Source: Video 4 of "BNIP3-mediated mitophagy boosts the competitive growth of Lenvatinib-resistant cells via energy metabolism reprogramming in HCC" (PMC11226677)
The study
The authors grow human liver cancer cells (Huh7) in stepwise increasing doses of the drug lenvatinib (3–30 µM) for 6 months to derive a line called Huh7R. They then culture Huh7R alone or mixed with the parental cells, and study growth, death and energy metabolism.

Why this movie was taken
It is one of four movies characterising the derived line before any mixing experiments: Huh7 and Huh7R, each without and with lenvatinib. Here Huh7R is cultured alone with 20 µM lenvatinib. The single panel is a greyscale image that looks like transmitted light; no fluorescent marker is described for these cells. It was filmed with a 10X objective on a high content imaging system for 48 h. The methods give one image every 30 min for the competition assay, but the file has more frames than that implies, so the time per frame is uncertain. No clock or scale bar is visible in the first and last frames.

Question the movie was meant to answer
How do Huh7R cells behave over 48 h in 20 µM lenvatinib, in number, shape, attachment and survival?

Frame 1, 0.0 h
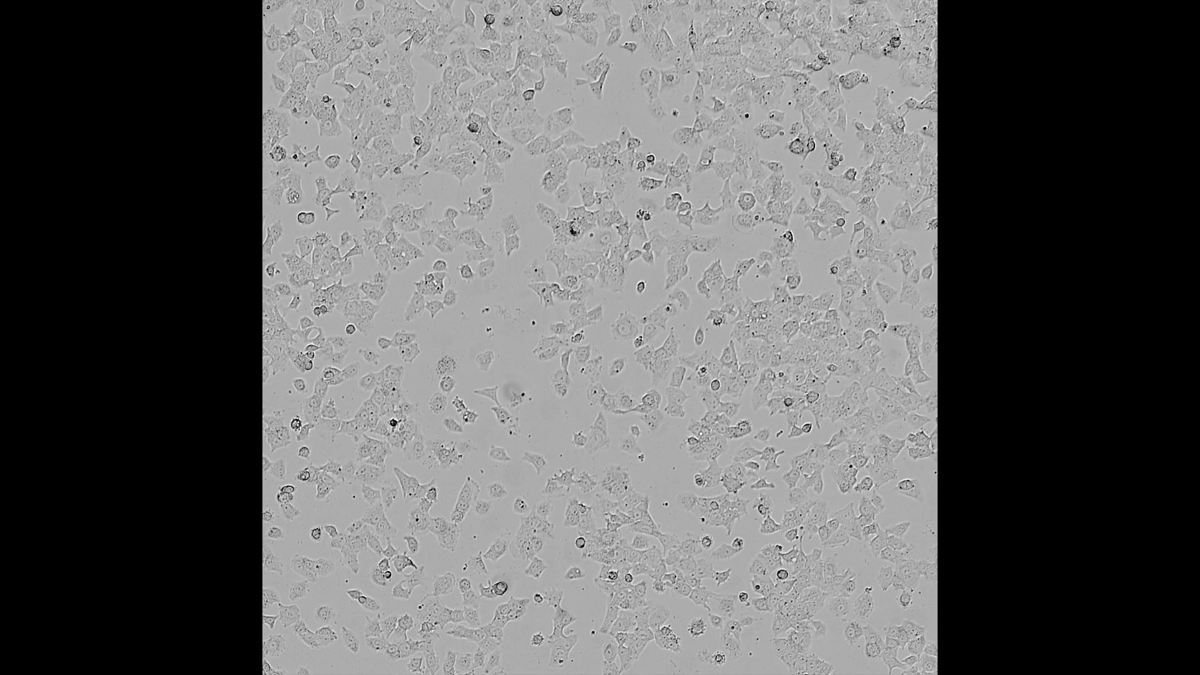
Huh7R cells are hepatocellular carcinoma cells of epithelial origin that spread on the dish through integrin adhesions, hold neighbours through cell-cell junctions and divide by briefly rounding up. In other work, parental Huh7 growth depends partly on an autocrine FGF19–FGFR4 loop feeding ERK signalling, and lenvatinib blocks FGFRs along with VEGFRs, PDGFRα, KIT and RET. Six months of rising dose should have favoured cells that proliferate or survive with that input reduced, perhaps through other receptors or altered metabolism. The movie tests this at 20 µM, within the selection range: resistant cells should stay spread and fill the space, whereas cells that are merely tolerant might persist without multiplying, and sensitive ones should retract, round and detach.

At the start the population is well attached but subconfluent. Most cells are flat and polygonal, many with a visible nucleus, and they form loose islands separated by bare substrate they could still grow into. Some cells at island edges extend short pointed protrusions. Scattered among them are compact, refractile round cells, which could be mitotic, incompletely spread or dying; a few knobbly clusters and small dark fragments look more like blebbing or dead cells. One frame cannot separate these fates, nor show whether the drug caused any of them.

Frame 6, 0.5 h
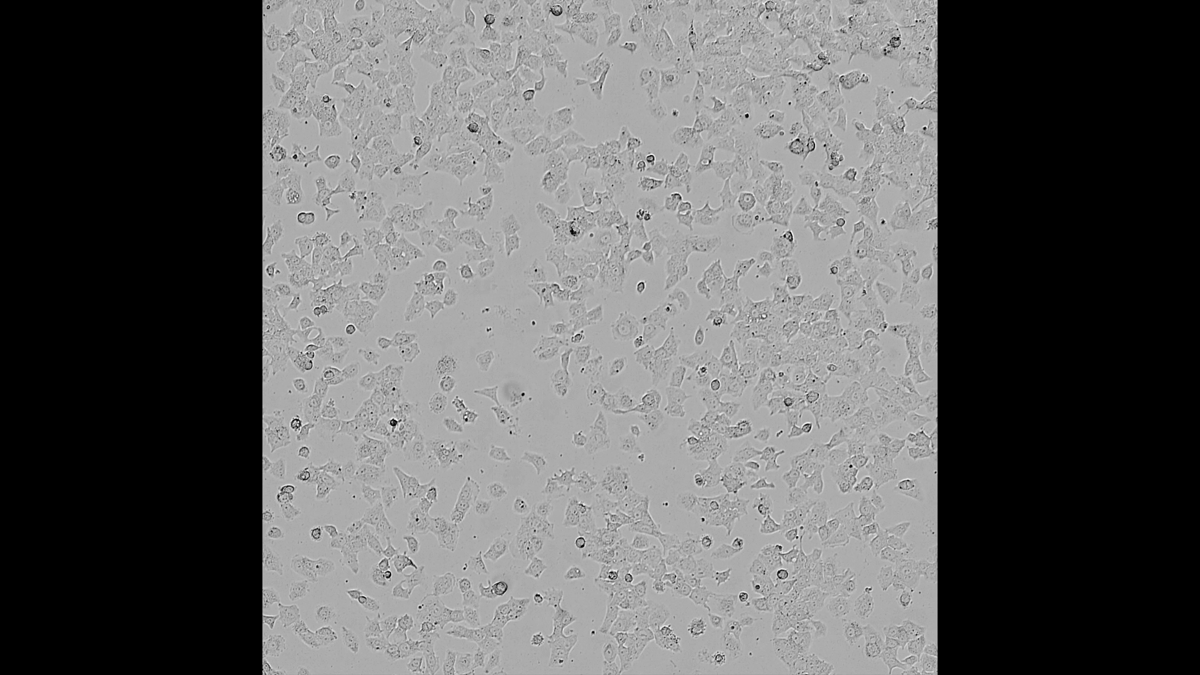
The Huh7R population shows no detectable change over this interval: the same flat cells hold the same outlines and contacts, and no cell visibly divides, spreads, rounds up or detaches. This stillness is probably not physiological. Over half an hour, living epithelial cells usually shift their lamellipodia at least slightly, blebbing cells change contour within minutes, and loosely attached dead cells drift. Here even the pointed edge protrusions, the knobbly clusters and the small dark fragments stay fixed, so the file most likely repeats a single exposure, which would also fit its having more frames than one image per 30 min would give.

The interval therefore says nothing about whether 20 µM lenvatinib is tolerated. In particular, the refractile round cells that stay round cannot be called arrested in mitosis or dying; their fate has to be read from later frames, by whether they split into two spreading daughters, flatten, or fragment.

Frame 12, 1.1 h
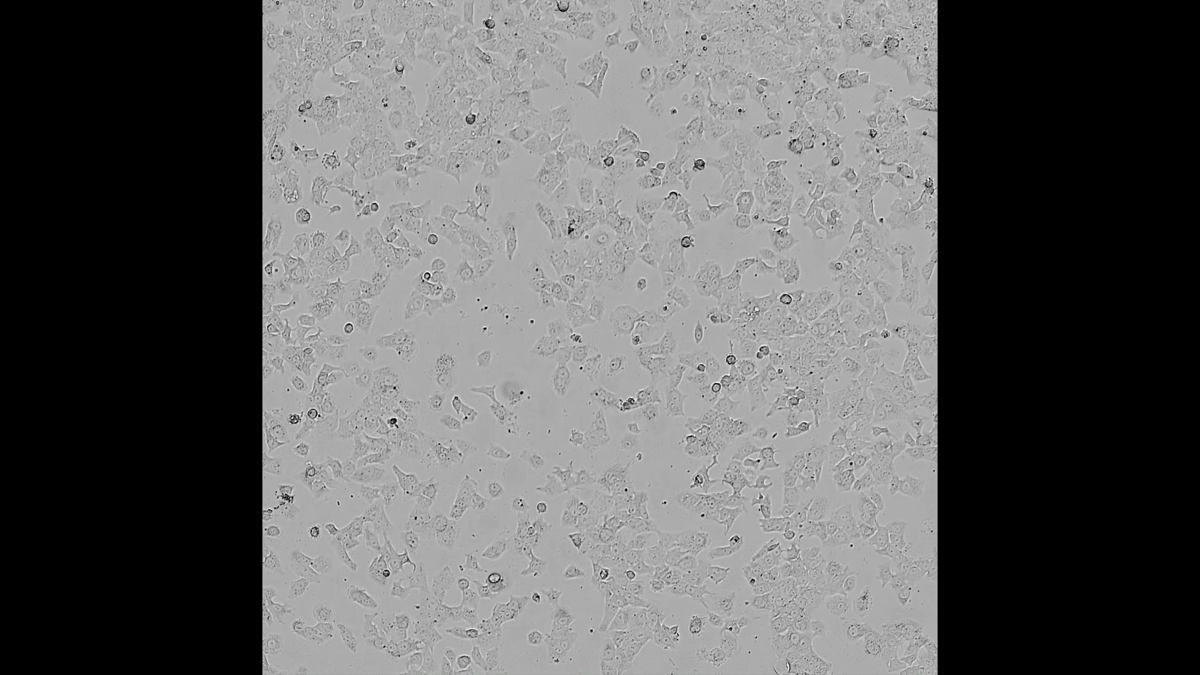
The Huh7R population is now visibly active, with division and cell loss going on side by side while most cells stay spread. In the upper right-hand sheet, a newly rounded cell carries a dark bar across its middle, probably a metaphase plate, and in the next exposure two half-round bodies lie in its place, as expected after cytokinesis. In the dense island, another flat cell becomes round and then appears as two smaller, touching bodies, and a round cell nearby gains a close partner. At least some cells therefore pass through mitosis in 20 µM lenvatinib, presumably with enough growth signalling that does not depend on the blocked receptors.

Other cells are failing: near one edge of the field, a clump of rounded cells breaks into dark, irregular fragments, probably apoptotic or secondarily lytic. Untreated cultures also shed some cells, so this loss cannot yet be blamed on the drug. A knobbly cluster in a gap, by contrast, gives way to flat, granular cells on the same spot, so it probably spread again rather than detached.

The changes come in two abrupt steps around a static stretch, supporting the repeated-exposure reading.

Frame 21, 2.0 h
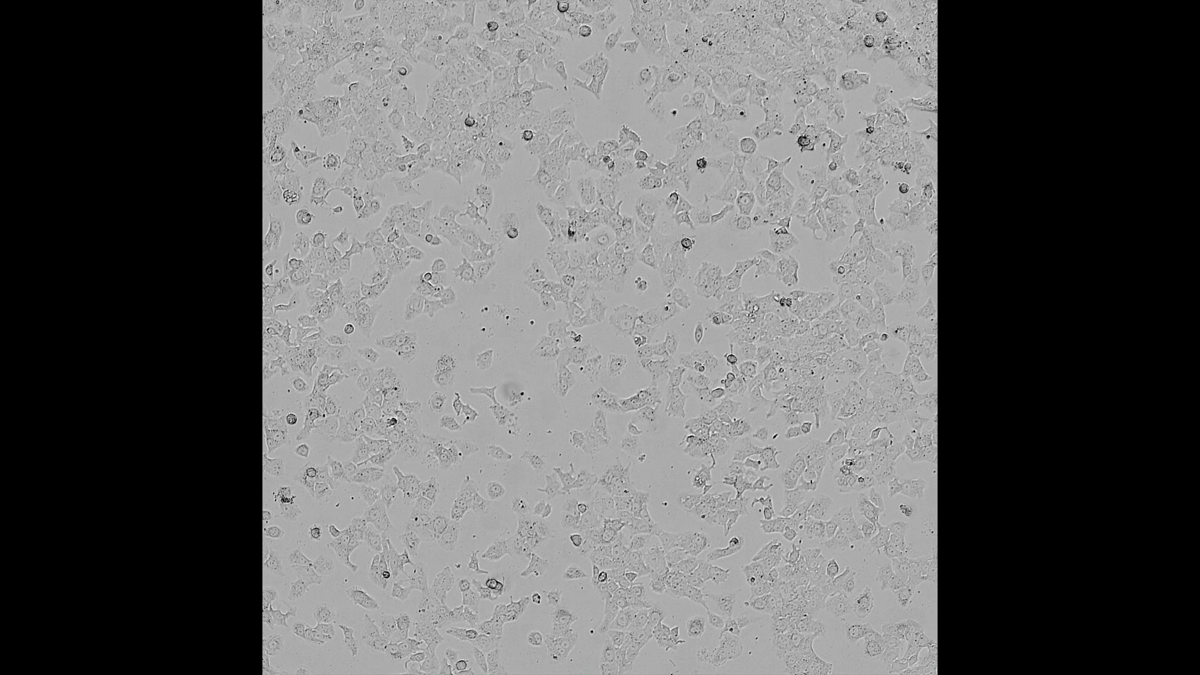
Huh7R cells are completing divisions in 20 µM lenvatinib. In the dense island, the touching pair noted earlier is no longer rounded, most likely because both daughters reattached and flattened. Close by, a smooth round cell is replaced by two compact, adjoining bodies, as expected just after cytokinesis, and another round cell below it also appears to split. Other cells have newly rounded at island edges, including a large, pale, smooth one that probably entered mitosis, though rounding alone does not prove it. Growth signalling past the inhibited receptors, or an incomplete block, could sustain this cycling.

Death continues alongside. One isolated round cell becomes a cluster of small lobes, and a spread cell elsewhere contracts into a knobbly mass, both suggesting apoptotic blebbing; for the first, an abnormal multipolar division remains possible. Most neighbours stay spread, so attachment is broadly preserved.

All these changes arrive in one step, so the order of events within it is unresolved.

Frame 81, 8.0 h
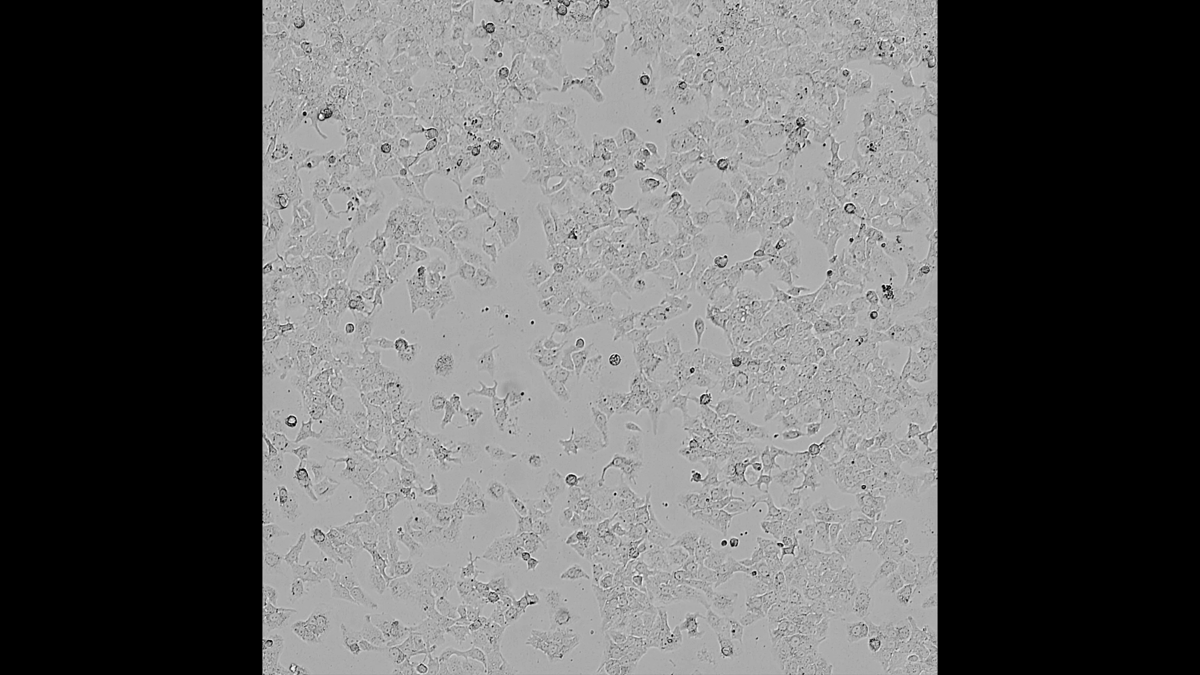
Huh7R cells in 20 µM lenvatinib stay motile and keep turning over, with spreading and probable division somewhat outpacing loss. Islands now look more continuous, although the central gap stays open. Cells around the gaps stretch into thin bridges and smooth concave edges, as expected when crawling cells remain joined to neighbours and pull on them. Several refractile round cells are replaced within about an hour by flat cells, a speed that fits mitosis and reattachment, although daughters cannot be traced in each case.

Other rounded cells take longer courses. One near the left margin stays round and bright-centred throughout, too long for ordinary mitosis, so it is probably stalled, dying or already dead. Another below it, round until about 5 h, regains a flat skirt by 7–8 h, and the clump that fragmented nearby clears its debris and leaves an attached, elongated cell, so prolonged rounding is not always fatal here. A dark, lobed cluster appears in the island on the right by 5.5 h and persists, probably an apoptotic cell.

The isolated lobed cell I called apoptotic has not fragmented but become more compact, so its fate is open. Most fragments in the central gap still have not moved, so they are stuck debris, and their earlier stillness was weak evidence for repeated exposures.

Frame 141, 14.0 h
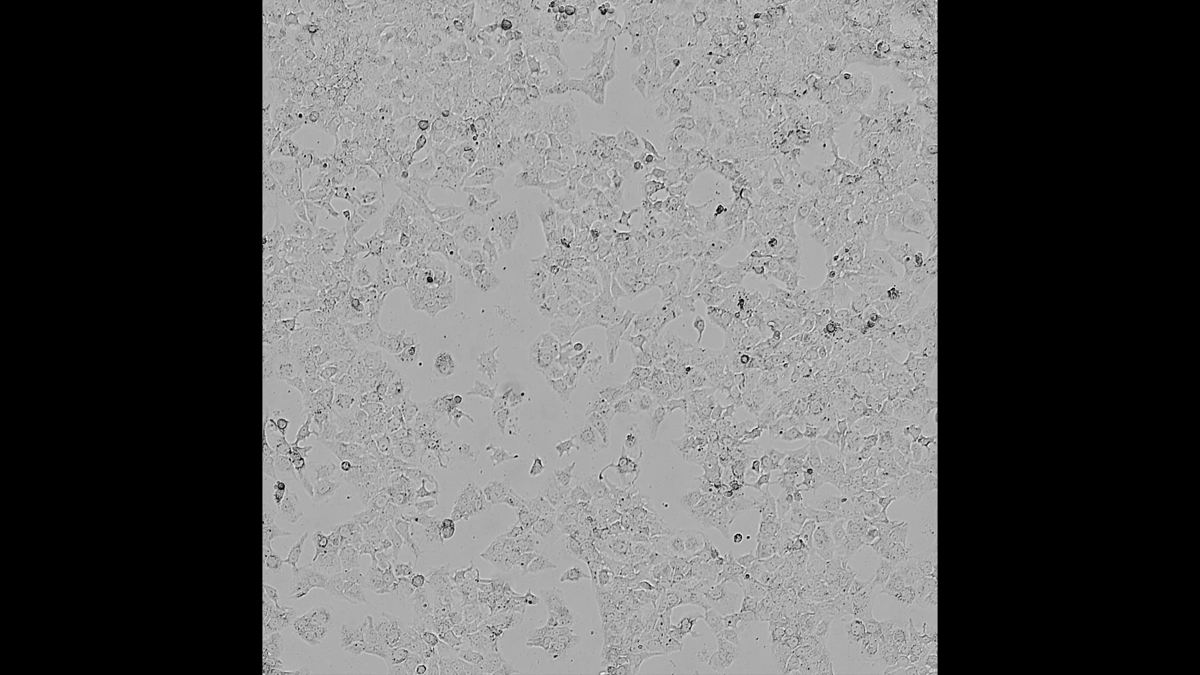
Huh7R cells go on spreading and joining islands in 20 µM lenvatinib while a minority die in place, so coverage rises modestly without sealing the sheet. Below the central gap, cells bridge an opening that separated two islands at 8 h; these cells still crawl and hold contacts, probably because integrin and junction function does not need the inhibited receptors. At the edge of the right-hand island, one cell is smooth and round only around 11 h, as expected for mitosis, although I cannot follow its daughters.

Death follows another course. Inside that island, a round cell at 12 h breaks into dark fragments by 13 h, and one beside the rounded gap shrinks to an irregular remnant, both probably apoptotic. The older lobed cluster persists, so corpses can stay attached and dark bodies overstate the current death rate. Conversely, most debris in the central gap has now gone, so it was not permanently stuck, and some losses leave no trace.

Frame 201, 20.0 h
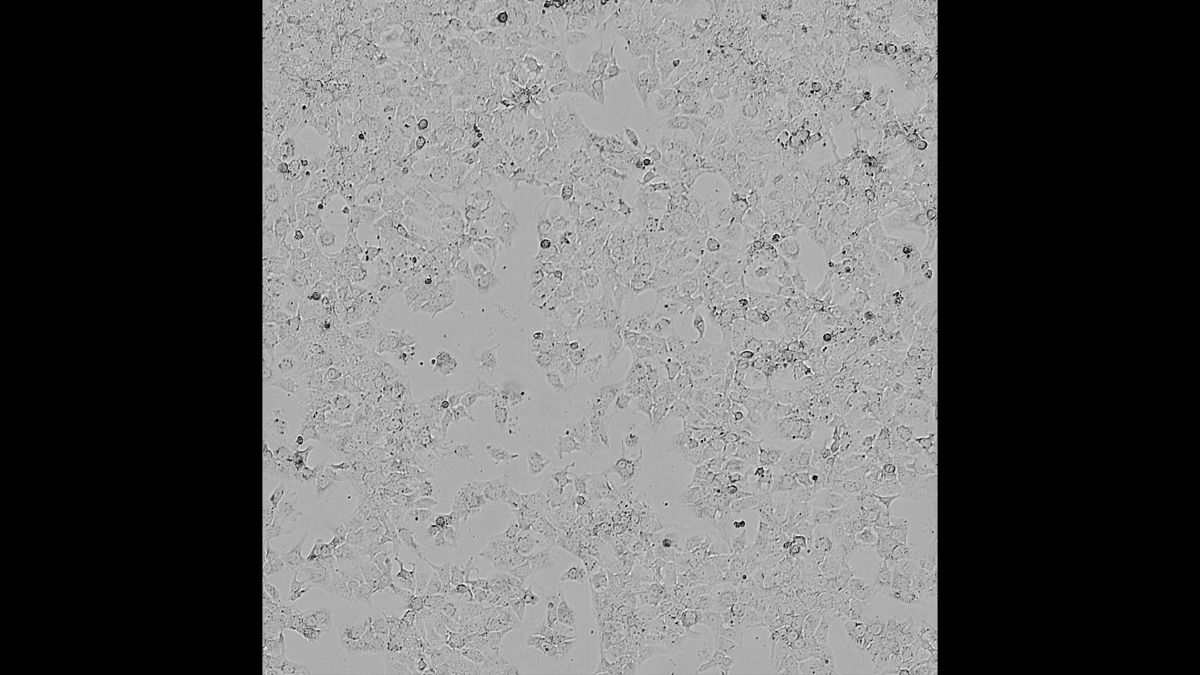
Huh7R turnover in 20 µM lenvatinib is now close to balance: cells keep dividing, dying and rearranging, but coverage barely rises. The rounded gap and most of the central gap stay open, even though edge cells could crawl into them. At the tip of the island bordering the upper gap, a spread cell rounds at 17–18 h and flat cells occupy the spot by 19 h, which fits mitosis and reattachment, though I cannot count daughters.

By 19–20 h, within the upper-left sheet, cells form a rosette, drawn out radially around a dark focus. A second contracted focus develops in the right-hand island. Probably dying cells contract while junctions pull on their neighbours, as in epithelial extrusion, but a local contraction without death could look similar.

Several compact round cells persist throughout, too long for normal mitosis. The remnant beside the rounded gap vanishes by 18 h, by detachment or engulfment, while the older lobed corpse remains.

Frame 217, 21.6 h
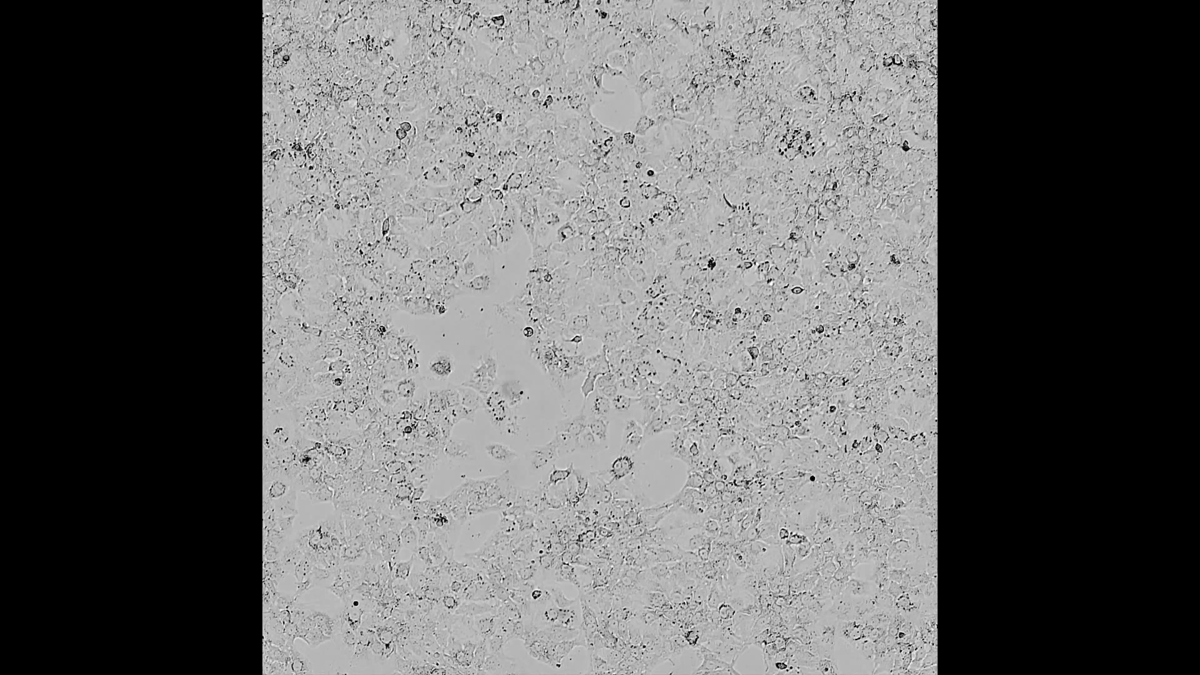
Huh7R cells have closed much of the open substrate in 20 µM lenvatinib, but almost certainly over more time than the label implies. Up to 21.3 h the islands change only locally; by 21.6 h the rounded gap and several right-hand gaps are filled, the upper gap is a small hole, and most cells are rearranged. Epithelial crawling cannot do this in half an hour, so hours are probably missing. The companion movies of untreated Huh7R and of parental cells break at nearly the same point, which fits an interruption of the whole run. The central gap and a granular cell isolated within it show it is the same field. Spreading, migration and division could all contribute, in unknown proportions. The net gain makes my earlier "close to balance" reading look like a lull rather than a plateau.

Before that jump, the upper-left rosette fades by about 21 h and the right-hand focus loosens by 20.3 h, so such contractions can be transient. A new star forms below the rounded gap at 20.8 h, with neighbours drawn radially toward one round cell. After the jump a dark clump lies on that spot, so this star probably formed around a dying cell. Dark granules look more numerous afterwards, but contrast changed too, so they cannot be counted as extra death.

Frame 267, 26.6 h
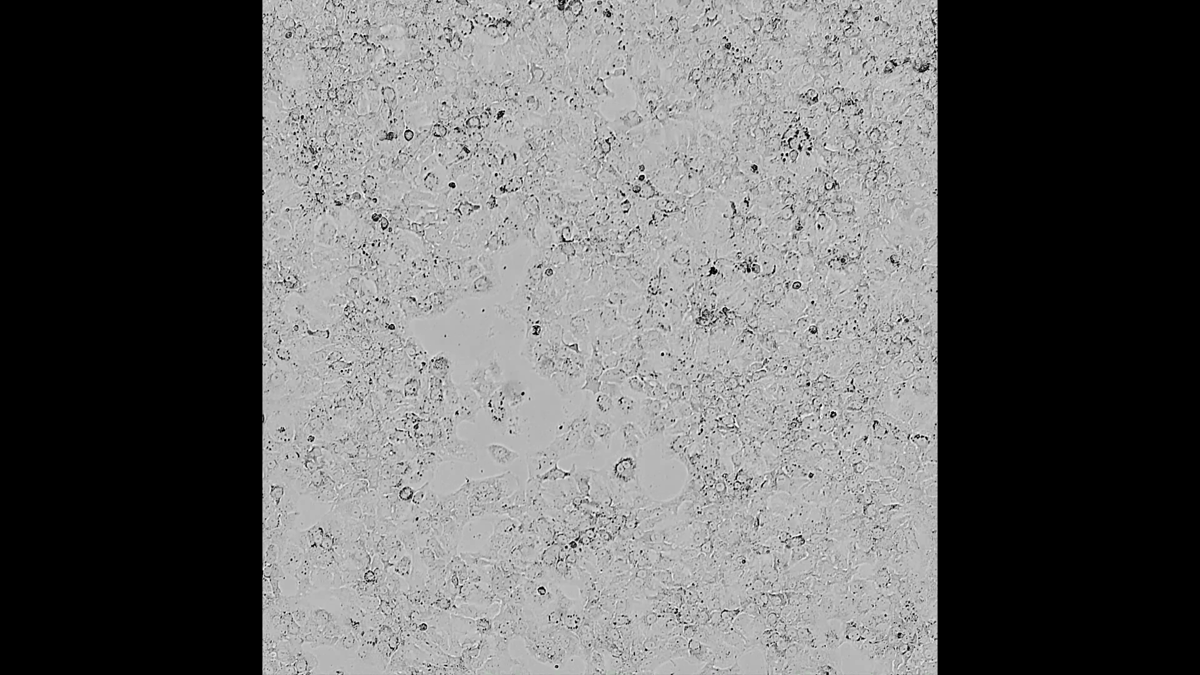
Huh7R cells are still advancing into open substrate in 20 µM lenvatinib, but slowly now that most of the dish is covered. Cells around the upper gap crowd inward and leave only a small remnant, while the sheet left of the central gap reaches a previously isolated granular cell at about 25.8 h. These cells evidently still crawl and adhere, although the central gap itself stays open.

Death goes on locally within the intact sheet. In the right-hand region, one cell becomes a cluster of dark bodies by 22.4 h, probably apoptotic. Below it, scattered granules gather into a star-shaped focus by about 24 h, which could be extrusion or local contraction, and it lasts to 26.6 h.

A touching round pair in the upper-left sheet stays rounded for nearly 5 h, longer than daughters normally take to flatten, and by 26.6 h only one of the two is left; death of a partner fits better than division. The large compact cell beside the rounded pocket below the central gap also persists. It holds two clear nuclei ringed by dark granules, so it is probably a living binucleate cell, or two closely joined cells, rather than one arrested in mitosis.

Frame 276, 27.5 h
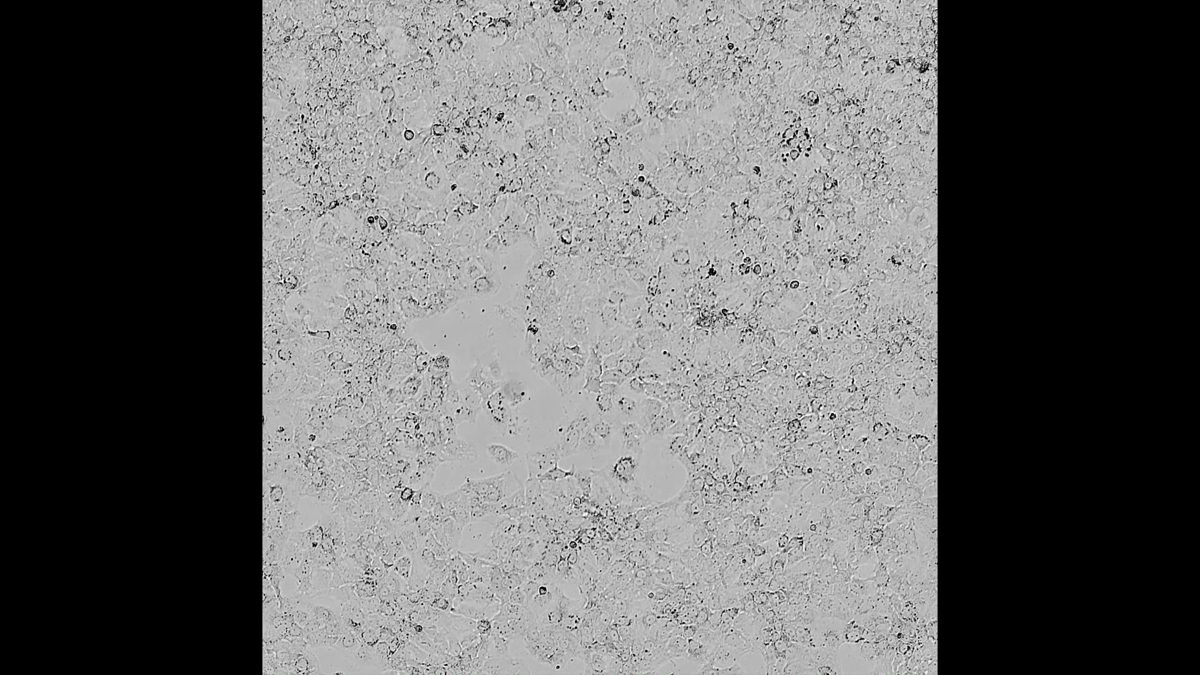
Huh7R cells are still remodelling locally in 20 µM lenvatinib, but their coverage hardly changes. The central gap and the rounded pocket below it keep their outlines, so any crawling at those edges is small on this timescale. All visible change comes in one step at 27.1 h, between static stretches that are probably repeated exposures, so the order of events is hidden.

Within the upper-left sheet, the remaining member of the long-lived round pair stays round, which makes a stalled or dying cell more likely than one in mitosis, and a dark mass beside it vanishes, probably by detachment or engulfment. A little below, two other touching dark bodies separate slightly without flattening, so they too look more like failing cells than daughters. In the right-hand region, the cluster of dark bodies seen since about 22.4 h changes from a granular mass into several small round bodies; it has stayed confined to one spot for about 5 h, which favours apoptotic fragmentation over recent division. A round cell in the lower-left loses its crisp outline, perhaps flattening after mitosis, though no daughters are visible. The star-shaped focus persists, so that contraction or extrusion remains unresolved.

